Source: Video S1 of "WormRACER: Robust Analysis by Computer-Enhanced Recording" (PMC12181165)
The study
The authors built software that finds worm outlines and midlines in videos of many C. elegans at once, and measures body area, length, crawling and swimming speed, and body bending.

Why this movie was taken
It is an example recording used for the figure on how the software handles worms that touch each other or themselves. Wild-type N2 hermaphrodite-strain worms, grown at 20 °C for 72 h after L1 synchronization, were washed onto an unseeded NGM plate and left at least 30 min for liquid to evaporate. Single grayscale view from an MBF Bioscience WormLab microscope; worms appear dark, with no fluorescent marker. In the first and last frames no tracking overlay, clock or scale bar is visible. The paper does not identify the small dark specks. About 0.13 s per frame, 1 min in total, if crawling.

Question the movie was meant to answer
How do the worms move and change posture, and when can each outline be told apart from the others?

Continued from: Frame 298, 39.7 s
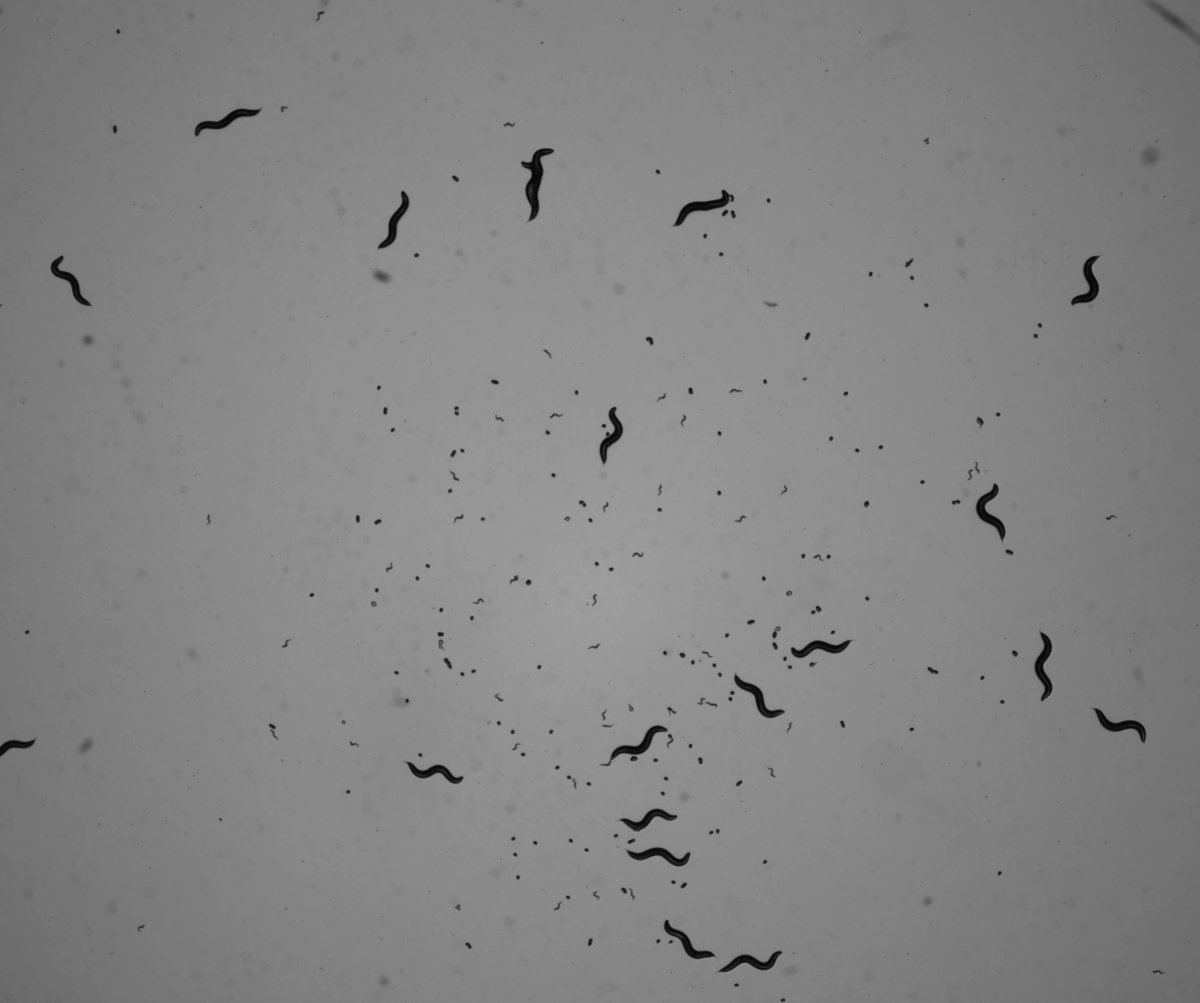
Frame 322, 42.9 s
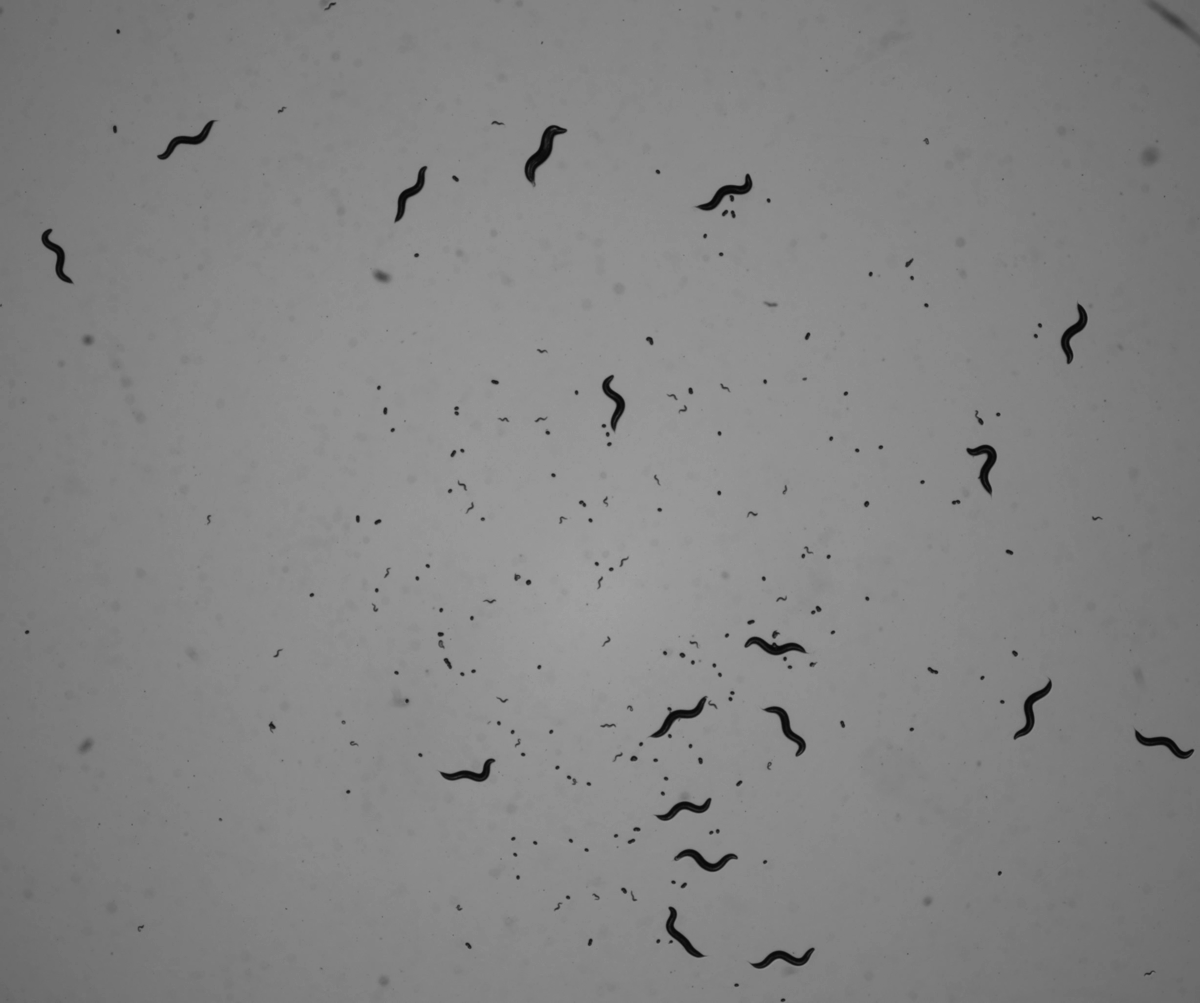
Forward crawling now separates all but one of the adults' contacts. The side-by-side pair in the upper group advances about 0.4 of a body length, faster than before, yet its two splayed heads come back together by about 41.3 s and it again bends like one thick worm. The splaying was probably a brief head swing rather than the start of parting.

The adult that stopped among specks is crawling at its usual pace from the start of this interval and passes them, so the halt was temporary; the specks stay put, consistent with eggs. The left member of the pair that crossed near the lower edge instead shifts only slightly while its former partner crawls on, with no clear reversal.

At right, the deeply bent adult first straightens as it advances, then hooks its front sharply left at 42.4–42.9 s. Stronger contraction on one side is probably steering it, though this could become a sharper turn. One adult leaves at the left edge.

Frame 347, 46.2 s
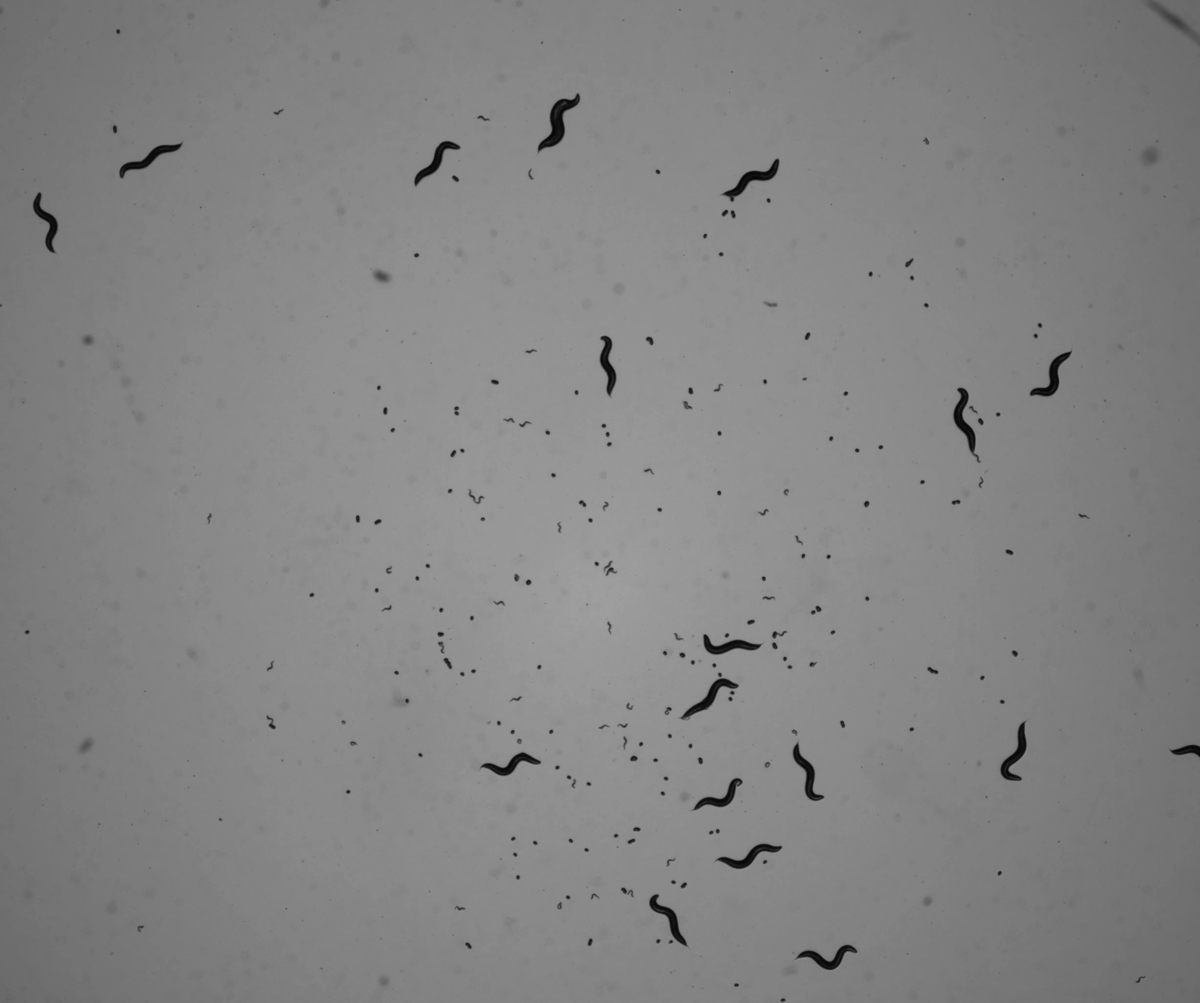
The adult that hooked its front left at far right was steering, not starting an omega turn. It swings its front upward by about 44 s while the deep bend moves back along its body. It then lengthens into a shallow S, having advanced over half a body length on a nearly unchanged heading. Alternating dorsal and ventral contraction was therefore probably maintained.

The side-by-side pair in the upper group still bends as one thick body and advances about half a body length, keeping pace with its slower neighbours. It had moved at only about half their speed before 43 s, so close contact can slow travel but need not. Both tails trail behind, as expected if both animals crawl forward.

The adult that stalled near the lower edge slowly resumes, moving about a third of a length. In the cluster, two adults converge on crossing paths but stay distinct, one curling its front upward and the other bending its front to the right. One adult is leaving at the right edge.

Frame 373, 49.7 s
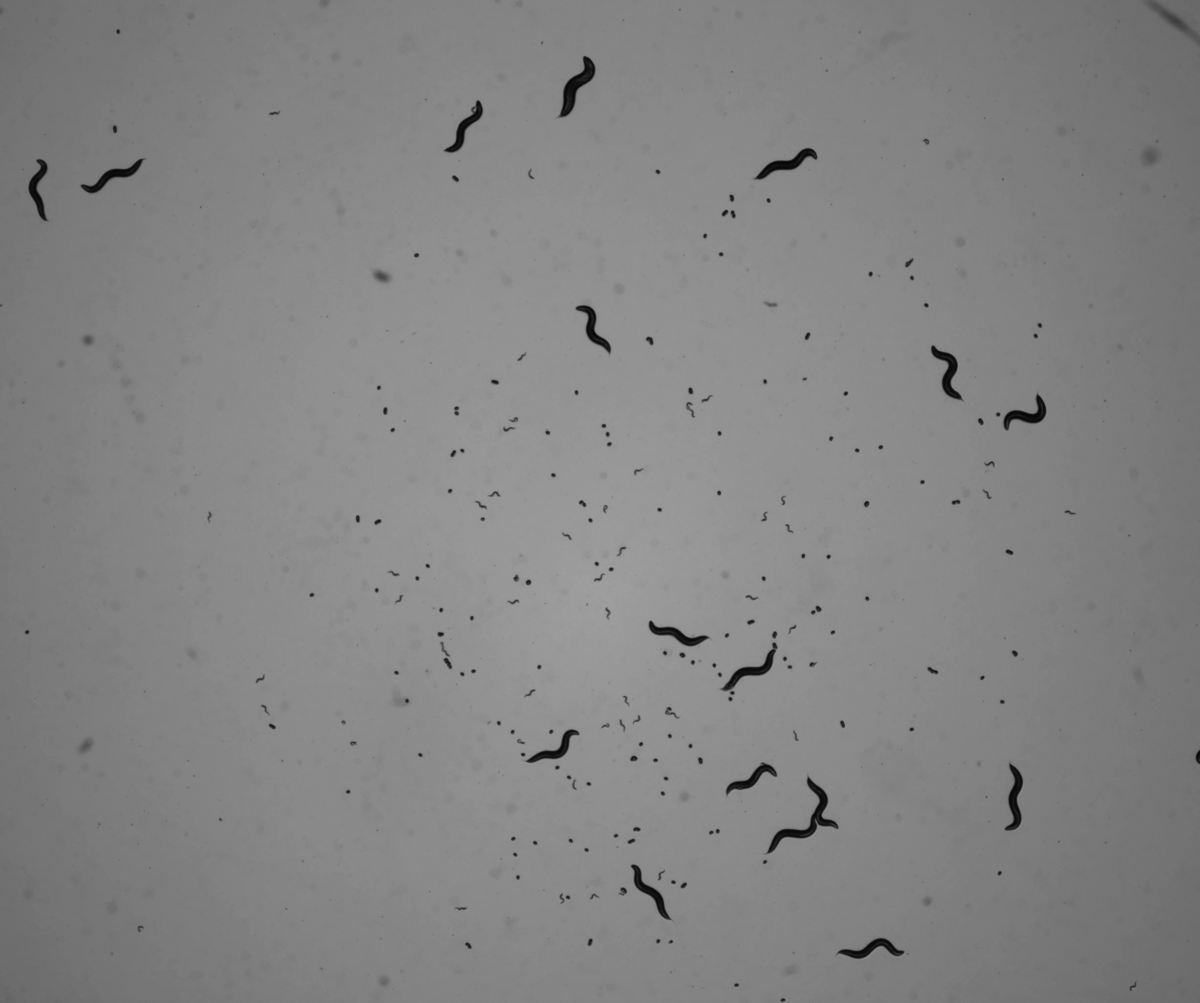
The adults keep crawling forward, and the interval ends one near-contact and starts a real one. In the cluster, the two converging adults keep their body waves going and slide past each other in opposite directions. Their outlines stay distinct, so crossing paths alone need not merge them.

Lower down, one adult descends as another climbs from its left. Their front ends meet at about 49.2 s and the outlines form a Y by 49.7 s. Neither has visibly backed up, though any touch-evoked reversal could still follow.

At upper right, an adult first travels downward, then from about 49.2 s swings its front sharply left into a deep hook. Stronger muscle contraction on one side is probably steering it. There is no self-contact, so an omega turn is not established.

The side-by-side pair in the upper group again advances over half a body length with matched bends, supporting the view that both travel forward. At far left, two adults draw closer but stay apart.

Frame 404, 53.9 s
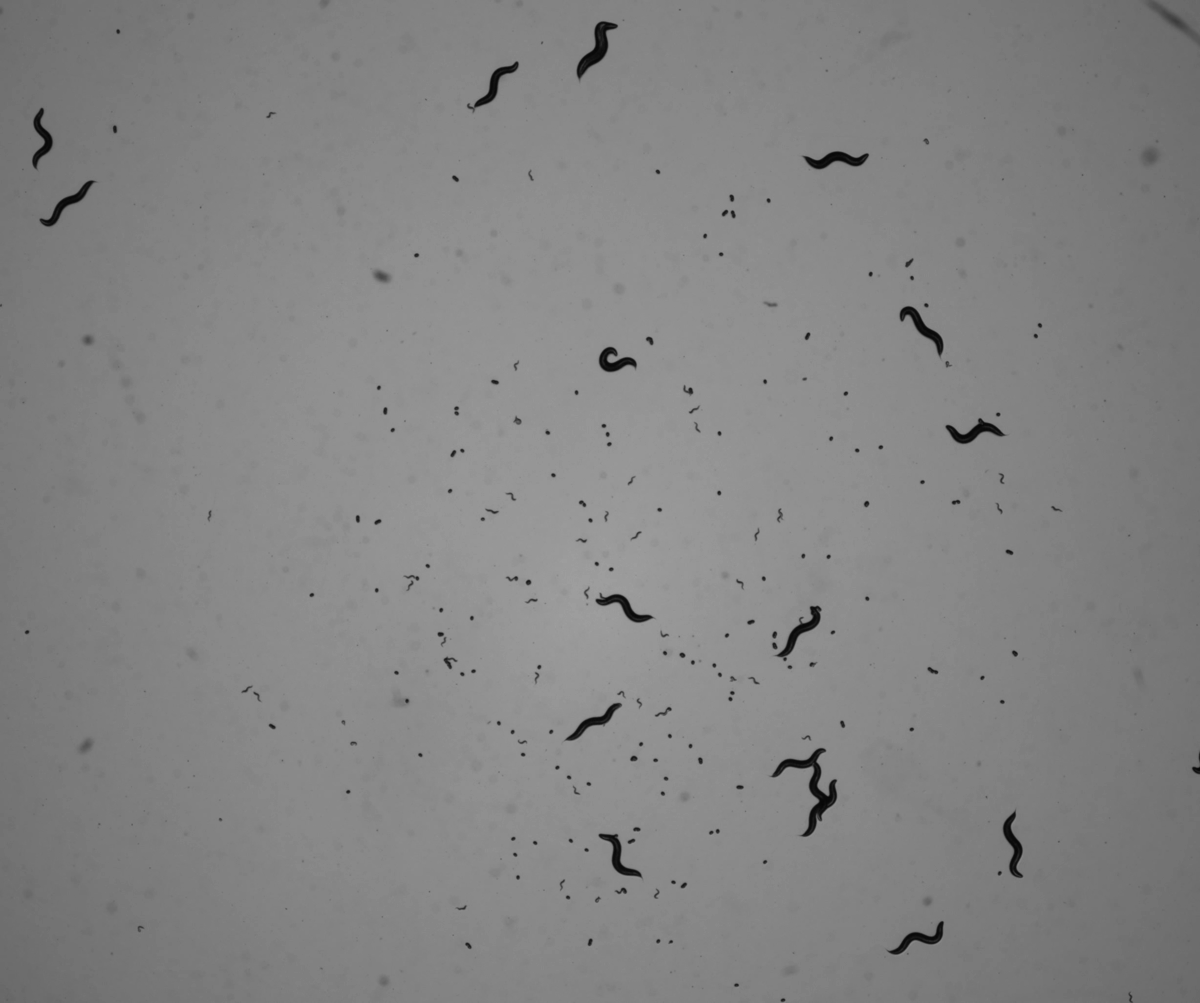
One central adult, the same one that coiled low in the cluster earlier, reverses and folds again. From about 49.7 s it slides tail-first for two thirds of a body length, until about 53 s, with no adult near. Its head bends over as the backing ends, leaving a tight C with a small gap by 53.9 s. The order matches its first turn: reversal, then sustained one-sided contraction starting at the head.

The two adults that met head to head become intertwined. The climber keeps advancing. The descending one stalls and then, from about 51.6 to 53 s, backs up by about 0.2 of a body length, pulling its head in beneath the climber. A response to head touch is plausible, though it came over 2 s after contact. A third adult, crawling rightward, meets its tail by about 53.2 s, and its head re-emerges forward at 53.7 s; touch behind can promote forward movement in other work, but this timing could be chance. Three outlines are now joined.

The adult that hooked left at upper right crawls about a body length that way as the hook flattens, confirming steering. The far-left adults pass without contact. The side-by-side pair still travels as one thick body.

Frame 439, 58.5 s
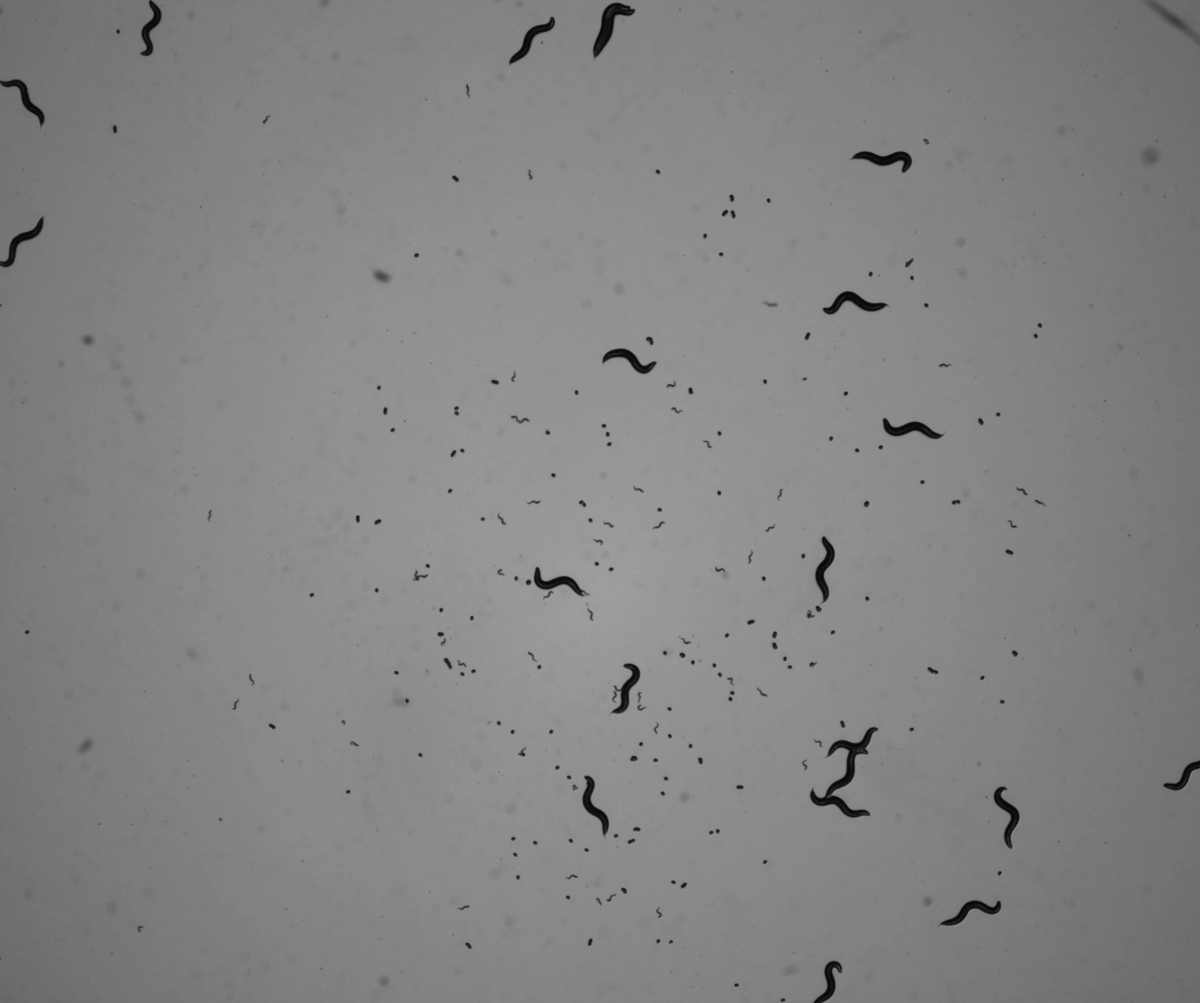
The central adult completes what looks like an omega turn. Its head closes a loop by about 54.7 s, slides back along its own flank into a hairpin, then opens into a shallow S by 58.5 s while the bend stays nearly fixed on the agar. Alternating contraction has presumably resumed, on a heading roughly 120° from the one before its reversal.

At lower right, another adult stops at about 55 s and from about 55.9 s backs up, tail first, by some 0.6 of a body length. A neighbour is approaching its head but a clear gap remains, so touch is not the trigger.

In the tangled trio, the descending adult moves forward again. Its head curls round in a small loop, its tail clears the third adult by about 55.5 s, and its front swings right as it slides out. The climber meanwhile reaches the third adult by about 56.9 s, leaving the three joined as a chain: forward crawling has exchanged contacts, not ended them.

Left of the trio, another adult swings its front upward and steers without self-contact. The side-by-side pair nearly halts until about 56 s, then advances, still as one thick body.

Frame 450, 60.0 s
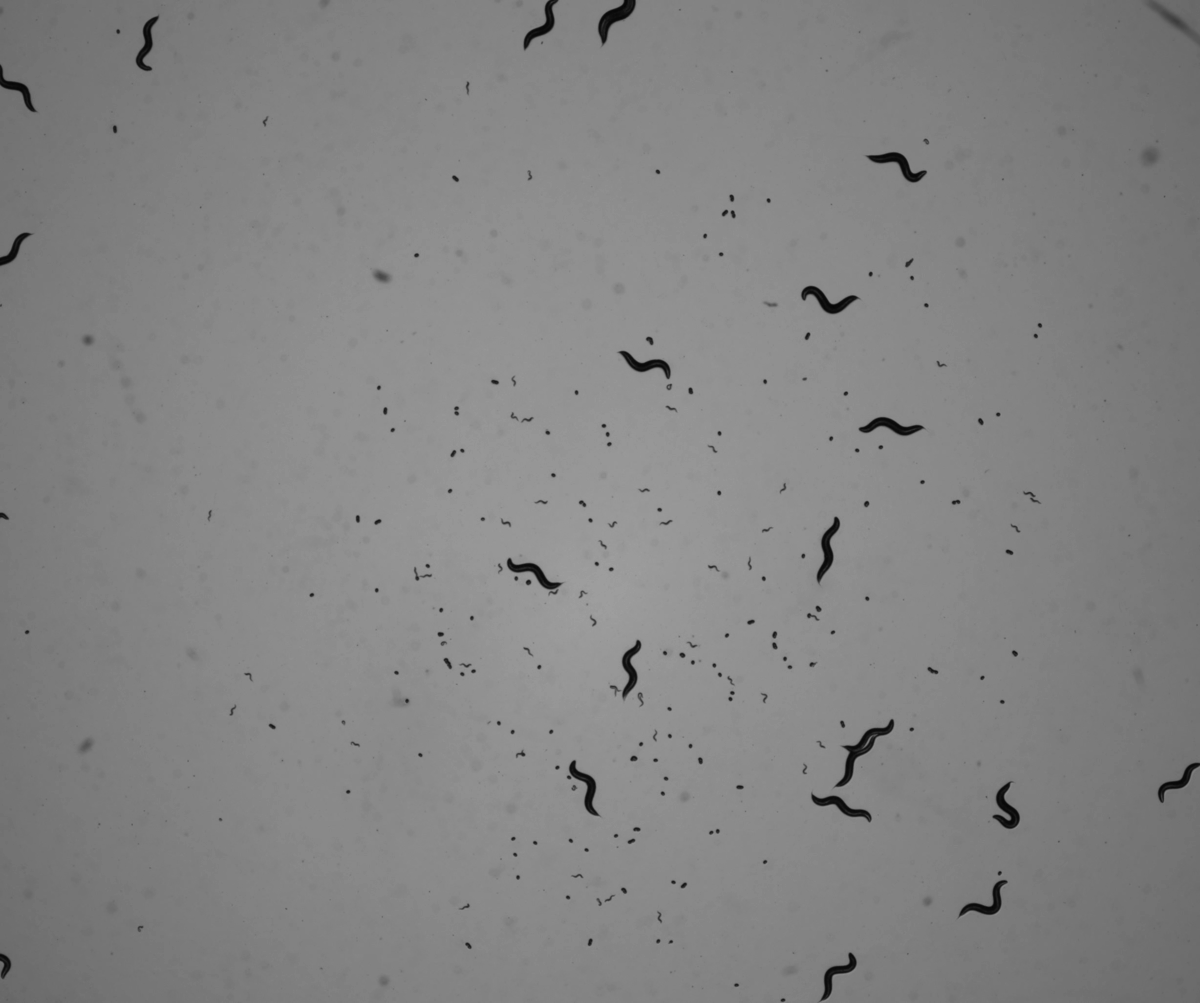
The lower-right adult ends its reversal at about 59.1 s, some 0.7 of a body length behind where it began, and its head curls sharply back toward its flank while its tail barely moves. It had crawled with this end leading for most of the movie, so this is the reversal-then-head-bend sequence that preceded the earlier omega turns. Sustained one-sided contraction could produce it, but the movie ends before any self-contact.

Most other adults keep propagating shallow S-waves to the end, advancing roughly a third of a body length in this short interval. In the tangled trio the climber crawls upward, drawing its rear off the descending adult, so a narrow gap frees that outline by 60.0 s. The climber's front meanwhile slides along the third adult's flank, and the crossed chain becomes an overlapping, nearly parallel pair.

The side-by-side pair is leaving at the upper edge, still resembling one thick worm. Across the movie, continued crawling resolved most contacts, usually without visible reversal, and opening out resolved the self-contacts; matched travel kept this pair unreadable.

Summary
Day 1 *C. elegans* adults crawl on their sides by passing dorsal-ventral bends along the body. From other work, cholinergic motor neurons contract muscle on one side while GABAergic neurons relax the other, and surface resistance turns the wave into thrust. Neither neurons nor muscles are visible here. Most adults kept shallow S-waves for the full minute and often covered half a body length or more in about 3 s. A few paused and resumed, so their slowness was temporary.

Two adults made three apparent omega turns with self-contact, one at 8.6–13.6 s and the other at about 13–21 s and again at 53–58.5 s. Each followed a clear reversal of 0.7–0.8 body lengths (5.3–8.6, 8.8–12.7 and 49.7–53 s) and changed heading by roughly 120–180°. Another adult reversed at 55.9–59.1 s and was bending its head over as the movie ended. One turned sharply without reversal or self-contact by 36.2 s. Touching neighbours usually slid past each other, as at 15–19.8 s and 27.3–39.7 s. One pair came side by side by 25.9 s and still moved as one thick body at 60 s. Tiny curved bodies, probably larvae, also moved among stationary specks, and no egg laying was seen.

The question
The movie answers this partly. Posture and movement are clear: mostly continuous forward crawling, with steering, pauses and occasional reversals that lead into sharp turns. Outlines are distinct when adults are apart (most at 0.0 and 42.9 s), and even on close passes without contact (49.7 s). They merge during crossing, end-to-flank contact, parallel overlap or self-contact (13.6 and 29.4 s), and usually become readable after sliding apart or uncoiling (19.8, 39.7, 58.5 s). The side-by-side pair stays unreadable from about 25.9 s. Head and tail can be assigned from earlier travel and the thin tail in many adults, but not inside every merged outline. No tracking overlay is shown, so the movie cannot say how well the software separates these animals.

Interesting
1. The side-by-side pair crawled forward with matched bends for over 30 s, although their heads swung independently at 34.5 and 39.7 s; two nearby adults without contact lost their match by 39.7 s. The pair moved at about half the speed of other adults until 43 s, nearly caught up, then almost halted near 54–56 s. Physical obstruction may synchronise the gaits, with the water film holding the bodies together. The joint travel is clear, the mechanism a guess. Vary film thickness, and compare touch-defective *mec-4* mutants at higher magnification.

2. The four long reversals all began in adults touching no other adult, whereas head-on contacts at 15 and 27.3 s caused none. Contact was followed by only short backing, at about 21–23 s and 51.6–53 s. So most reorientation here looks spontaneous, and touch between adults is a weak trigger, perhaps through habituation. About 21 adults made four long reversals in a minute, fitting the sparse reorientation described for worms long off food (PMC12310198). I am fairly sure of the pattern, though reversals under 0.1 body length could be missed. Count reversals after contact at different densities, at different times off food, and with controlled nose touch.

3. Probable larvae and eggs lie in a broad patch on this unseeded plate. Nearly all specks were there from the start, and the few that shifted were nudged by passing adults. Embryos laid early need hours to hatch, so the larvae were probably carried over in the wash, although late-retained embryos could hatch sooner. Confidence is moderate. Identify specks at high magnification, and image the plate from transfer onward with and without washing larvae away.

